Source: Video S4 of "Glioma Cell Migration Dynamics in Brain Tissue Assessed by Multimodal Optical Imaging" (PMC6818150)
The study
The authors place human U251 glioblastoma cells on 300 µm coronal slices of adult mouse brain kept in culture, and use live confocal imaging, together with label-free imaging of white matter, to study the routes and dynamics of cell movement in brain tissue.

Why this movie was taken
It is one of the high-magnification (40×, 0.95 NA) recordings of single cells with a clear direction of migration, taken to look at the mechanical interaction between a cell and the local vasculature. The U251 cell stably expresses GFP-actin (green). Blood vessels are labelled with isolectin GS-IB4 Alexa Fluor 568, which binds endothelial cells (magenta). No drug or other perturbation is described. Single panel; frames are 20 s apart, with a printed clock running from 0 to 980 s. Scale bar 50 µm.

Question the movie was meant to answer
As the cell moves, does the nearby blood vessel change position or shape, and if so, where relative to the cell and in which direction?

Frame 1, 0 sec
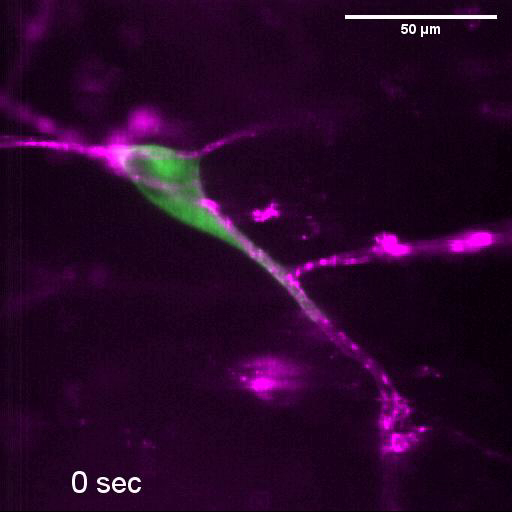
A human U251 glioblastoma cell is using a mouse brain capillary as its track. Its GFP-actin reports the cytoskeleton that shapes the cell and generates force, while isolectin marks the endothelial wall. In brain tissue, glioma cells often follow vessels because the basement membrane offers adhesive ligands and the perivascular border offers a path through dense neuropil. Typically a leading process adheres ahead, and actomyosin contraction then draws the bulky nucleus and soma forward. Those adhesions should pull back on the substrate, and a thin capillary in soft tissue may be compliant enough to show it. With no flow or blood pressure in a slice, vessel movement would be easier to attribute to the cell, though slice drift must be excluded.

At the start the cell is already polarized. Its broad soma sits where several capillary segments converge, and it tapers into a process that hugs one segment for roughly 50 µm, past a side branch. Actin and lectin signals overlap there, consistent with close apposition, though one optical view cannot prove adhesion. The soma's smooth, concave edge between two vessel contacts suggests a cortex under tension. The process probably points forward, but direction and pulling cannot be read from one frame. The side branch and lectin-bright spots along the wall will serve as position markers.

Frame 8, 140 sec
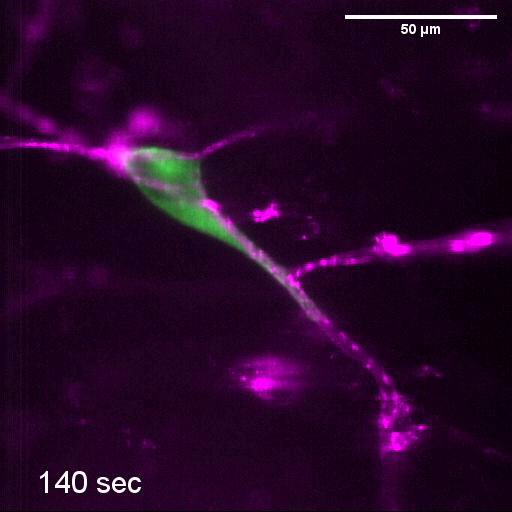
The cell is beginning to shift its soma toward the process, and its upper and rear margins have moved by only about 1 µm in 140 s. The process end shows no clear advance along the capillary, so the body is creeping forward while the front stays put. This supports, but does not yet prove, the process as the leading end, probably with actomyosin tension drawing the soma toward adhesions along the vessel.

The capillary network is already moving, slightly and in opposed directions. The vessel at the rear contact shifts sideways toward the cell's path by about 0.4 µm, and the wall at the soma's front, at the branch point and just past the process tip shifts forward by at most about 0.2 µm, close to what can be resolved. The lectin-rich far end, 40-50 µm beyond the visible tip, shifts back toward the cell by 0.3-0.5 µm. Lectin patches off the vessel hold within about 0.1 µm, which argues against whole-slice drift. Early inward pulling on the vessel from both ends would fit, and backward movement ahead is what leading-edge adhesions should cause, although this far end lies well past any visible GFP-actin. A small local focus change remains possible.

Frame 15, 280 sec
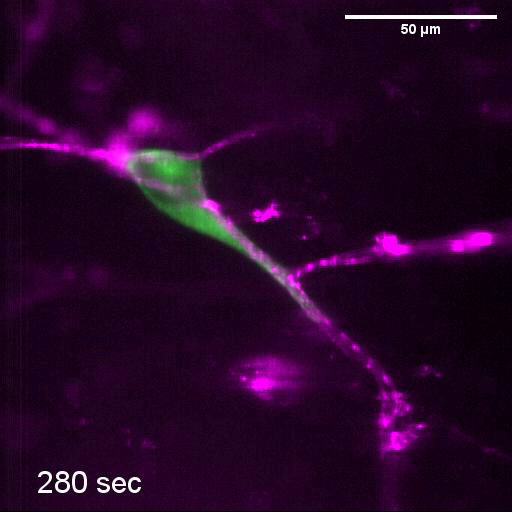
The cell keeps drawing its soma toward the process at much the same slow pace. Its rear margin has moved roughly another 1 µm in 140 s and its upper margin a little less, without a visible jump, so this still looks like steady contraction rather than a sudden rear release. The process stays thin and aligned with the capillary, and its tip shows no advance I can resolve. Continued soma movement behind a nearly stationary front strengthens the reading that the process leads and anchors the cell, probably with actomyosin doing the pulling.

The capillary wall now follows the soma more clearly. The lectin-bright spot at the soma's front and a small spot under its rear each move forward by about 0.4-0.5 µm, the branch point and the wall just past the tip by about 0.2 µm, and the incoming rear segment again shifts sideways by a few tenths of a micron. The far end moves back toward the cell by another 0.3-0.5 µm, while off-vessel lectin patches stay within about 0.1 µm. The soma therefore seems to carry the wall beneath it forward while something draws in the vessel far ahead. Lectin-positive strands crossing the soma look a little clearer, perhaps because the cell body is sliding over them or focus has changed slightly.

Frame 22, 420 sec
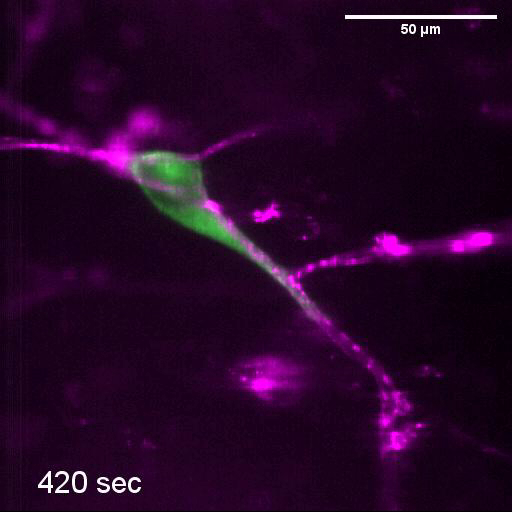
The cell keeps hauling its soma toward the process at nearly the same pace: the rear margin has advanced about another 1 µm and the upper margin slightly less, with no jump. The process still shows no resolvable advance along the capillary. Slow shortening between a held front and a creeping rear fits sustained actomyosin tension, with rear attachments yielding or slipping gradually. GFP-actin shows no new focus that would pinpoint where contraction acts.

The vessel at the rear and under the soma follows by only about 0.2 µm, far less than the rear cell margin. The soma is therefore mostly sliding past the wall while tugging it a little, so the coupling is probably loose. The branch point and the spot at the soma's front move forward by similar small amounts, and the wall just past the visible tip by about 0.35 µm, so adhesions at that tip are not drawing the wall there backward. Farther ahead the vessel's far end keeps moving back toward the cell, by about 0.2-0.5 µm depending on the point. Off-vessel lectin patches hold within about 0.1 µm, so slice drift explains little of this. The opposed movements meet some way beyond the visible tip.

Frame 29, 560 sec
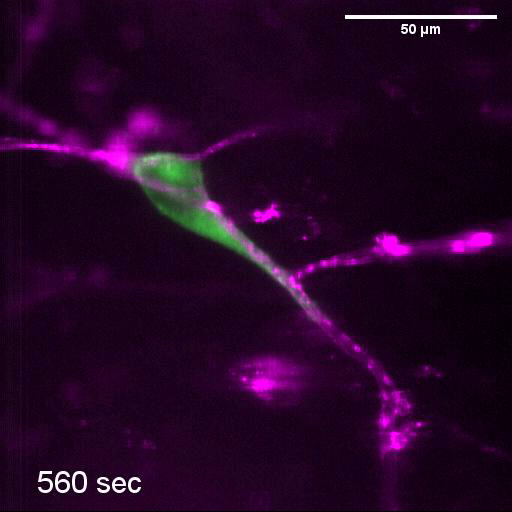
The cell continues to reel its soma toward the process without extending at the front. The rear margin advances about another 1 µm and the upper margin roughly half that, again without a jump, while the actin-rich process keeps its alignment and shows no resolvable tip advance. The total is now about 4 µm of rear movement in 560 s, close to 25 µm/h if sustained. Such even progress suggests continuous actomyosin tension with gradual adhesion turnover, rather than cycles of sticking and abrupt release.

The vessel at the rear contact follows by only 0.2-0.3 µm, so the soma is mainly sliding past the wall there. The bright spot at the soma's front shifts forward by about 0.4 µm and the branch point by about 0.35 µm, while the clump beside the cell moves less than 0.1 µm, so this is vessel movement rather than local drift. The far end of the vessel shifts back toward the cell by another 0.2-0.5 µm. Since the start the front spot has gone forward by a little over 1 µm and the far end backward by about 1-2 µm, so the stretch between them is shortening. The lectin strand crossing the soma appears to link the rear and front vessel segments, so the cell probably straddles the capillary.

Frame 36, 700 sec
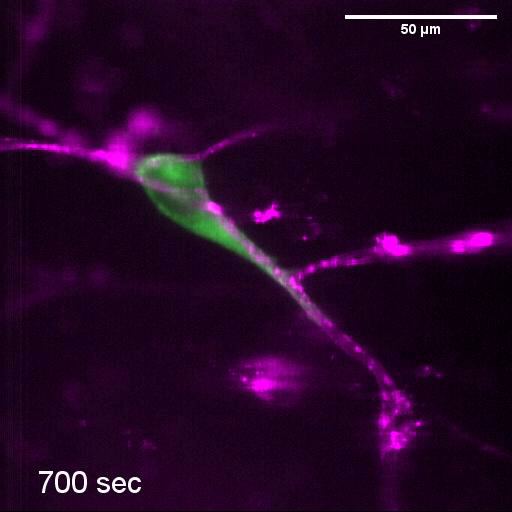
The cell is hauling its soma forward somewhat faster. The rear margin gains about 1.5-2 µm, compared with about 1 µm in earlier intervals, and the upper margin only about a third of a micron, making 5-6 µm in 700 s at the rear. The GFP-actin-rich process shows no resolvable tip advance, so the cell is still shortening behind a held front, probably under actomyosin tension, with rear contacts now giving way more readily.

The capillary at the rear contact shifts by 0.2-0.3 µm while the cell margin moves several times farther, further support for the soma slipping past the wall or gradually releasing it. The lectin-bright spot at the soma's front and the branch point move forward by 0.35-0.45 µm, and the wall just past the tip by about 0.5 µm; the clump beside the cell moves only about 0.1 µm, so drift accounts for little. The far end again moves back toward the cell by up to about 0.5 µm. If the visible tip were the main point of pull, the wall under it should move backward; it moves forward, so the pulling centre probably lies farther ahead, either on a process too dim to see or in another contractile structure. A slight focus change remains possible.

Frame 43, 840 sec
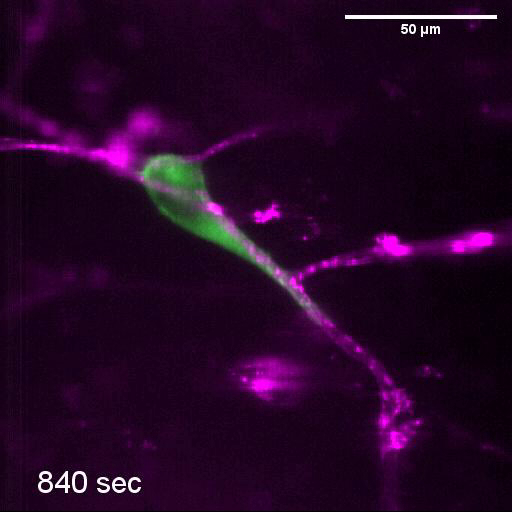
The cell is now freeing its rear from the vessel. The rear margin moves forward by another 1.5-2 µm, as fast as in the preceding interval, while the upper margin barely moves. Where the soma was broad against the capillary, it narrows to a small point from about 800 s, leaving more lectin-labelled wall exposed behind it. That shape suggests a last adhesive tether under tension, with neighbouring contacts peeling away or turning over, probably as actomyosin keeps contracting. The process still shows no resolvable tip advance.

As the rear pulls away, the bright lectin junction behind the cell stops following and slips back sideways by about 0.2 µm, having earlier been drawn about 1 µm toward the cell's path. That is small, but it is the direction expected of elastic recovery after the load is released. Ahead of it the vessel is still being carried: the bright spot at the soma's front moves forward by about 0.45 µm and the branch point by about 0.3 µm, with off-vessel patches within about 0.1 µm. The far end moves back toward the cell by a further 0.3-0.5 µm. Pull therefore appears to be easing at the rear while it persists in front.

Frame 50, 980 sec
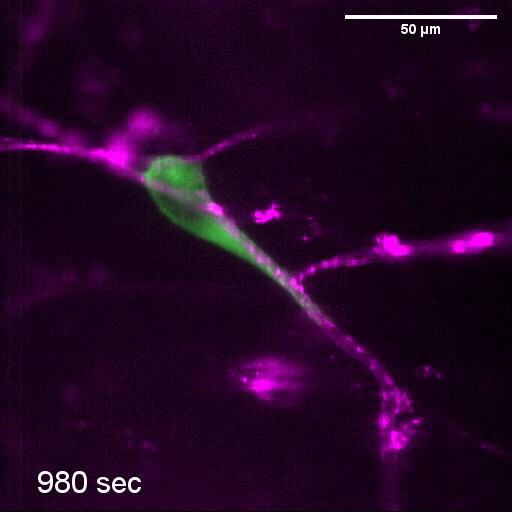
The cell keeps drawing its soma toward the held process, back at about its earlier pace. The rear margin gains roughly another 1 µm and the upper margin about a third of that, with no snap-back of the narrow rear point, so its presumed tether is still intact or yielding gradually. Over the whole movie the rear has advanced some 7-9 µm in 980 s, near 30 µm/h. The tip has moved forward by no more than about 2 µm, and the wall beneath it by about the same, so it has not advanced along the vessel. This is shortening behind an anchored front, probably actomyosin-driven.

A small lectin-bright spot at the rear point now hardly moves, about 0.1 µm, while the cell's point slides up to it by about 1 µm. The spot had already been carried forward nearly 2 µm, mostly while it lay under the soma, so the wall there now lags the cell rather than following it. The junction behind slips back slightly again. The wall at the soma's front and the branch point add another 0.2-0.3 µm forward, and the far end another 0.1-0.5 µm back toward the cell. Vessel displacement thus continues inward from the front, while the rear is relaxing or has been let go.

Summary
A U251 cell moves along a capillary by shortening toward a process that does not advance along the vessel. At 0 sec the cell was already polarized. Its soma lay where vessel segments converge, and a GFP-actin-rich process hugged one segment past a side branch. The rear margin crept forward by about 1 µm every 140 s, then by 1.5-2 µm per interval between 560 and 840 sec, without visible jumps. From about 800 sec the rear narrowed to a point, uncovering lectin-labelled wall. By 980 sec the rear had gained 7-9 µm (near 30 µm/h) and the upper margin 2-3 µm, while the process tip moved at most about 2 µm, together with the wall beneath it. In glioma cells elsewhere, adhesions and actomyosin power such movement (PMC11082118). Here that is inferred, because neither myosin nor adhesions are labelled. The gradual pace suggests continuous tension with turnover of rear contacts. The cell shortened during this window, so the movie does not show a full migration cycle.

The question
Yes, the vessel moves by 1-3 µm, steadily and in opposed directions. Beneath the cell the wall goes forward: the bright spot at the soma's front by about 2.3 µm, the branch point by 1.8 µm, and the wall just past the visible tip by about 2 µm. The far end, 40-50 µm beyond the tip, moves back toward the cell by 1-3 µm, from the first interval onward. At the rear, the incoming segment is drawn about 1 µm sideways toward the cell's path, and the junction there slips back by 0.3-0.4 µm after 700 sec as the rear pulls away. Off-vessel lectin patches move by at most about 0.6 µm and most by less than 0.5 µm, so drift cannot explain this. The pattern fits inward pulling ahead and some elastic recovery behind. At 1.5-3 nm/s at its far end, it falls within the range reported for glioma cells pulling vessels toward themselves in slices (0-7 nm/s; PMC11082118). The cause is not shown here; tissue relaxation or another contractile cell could contribute.

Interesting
1. The forward and backward movements meet about 30 µm beyond the visible tip, where no GFP-actin above background is found. If the visible tip were the pulling site, the wall under it should move backward, not forward. A thin, dim extension might pull farther ahead, or a pericyte or other lectin-positive cell at the far end might contract. The movement is clear; its source is not. Membrane labelling, z-stacks and laser cutting of the process, with cell-free vessels as controls, would test this.

2. The rear narrows to a point from about 800 sec, at a lectin-bright wall spot that had been carried forward by nearly 2 µm, mostly while under the soma, and then almost stopped. This could be a last adhesion that resists release after the soma has let go of the surrounding wall. The narrowing is clear; the adhesion is a guess. Fluorescent paxillin or talin, and blocking integrins or CD44, which both support glioma migration in slices (PMC11082118), would test it.

3. A lectin-labelled strand crosses the soma throughout and is seen more clearly in some frames. The cell may straddle or wrap the capillary, so its nucleus might be deformed as it passes. Overlap is clear, wrapping uncertain. Three-dimensional imaging with nuclear and basement-membrane labels would resolve it.

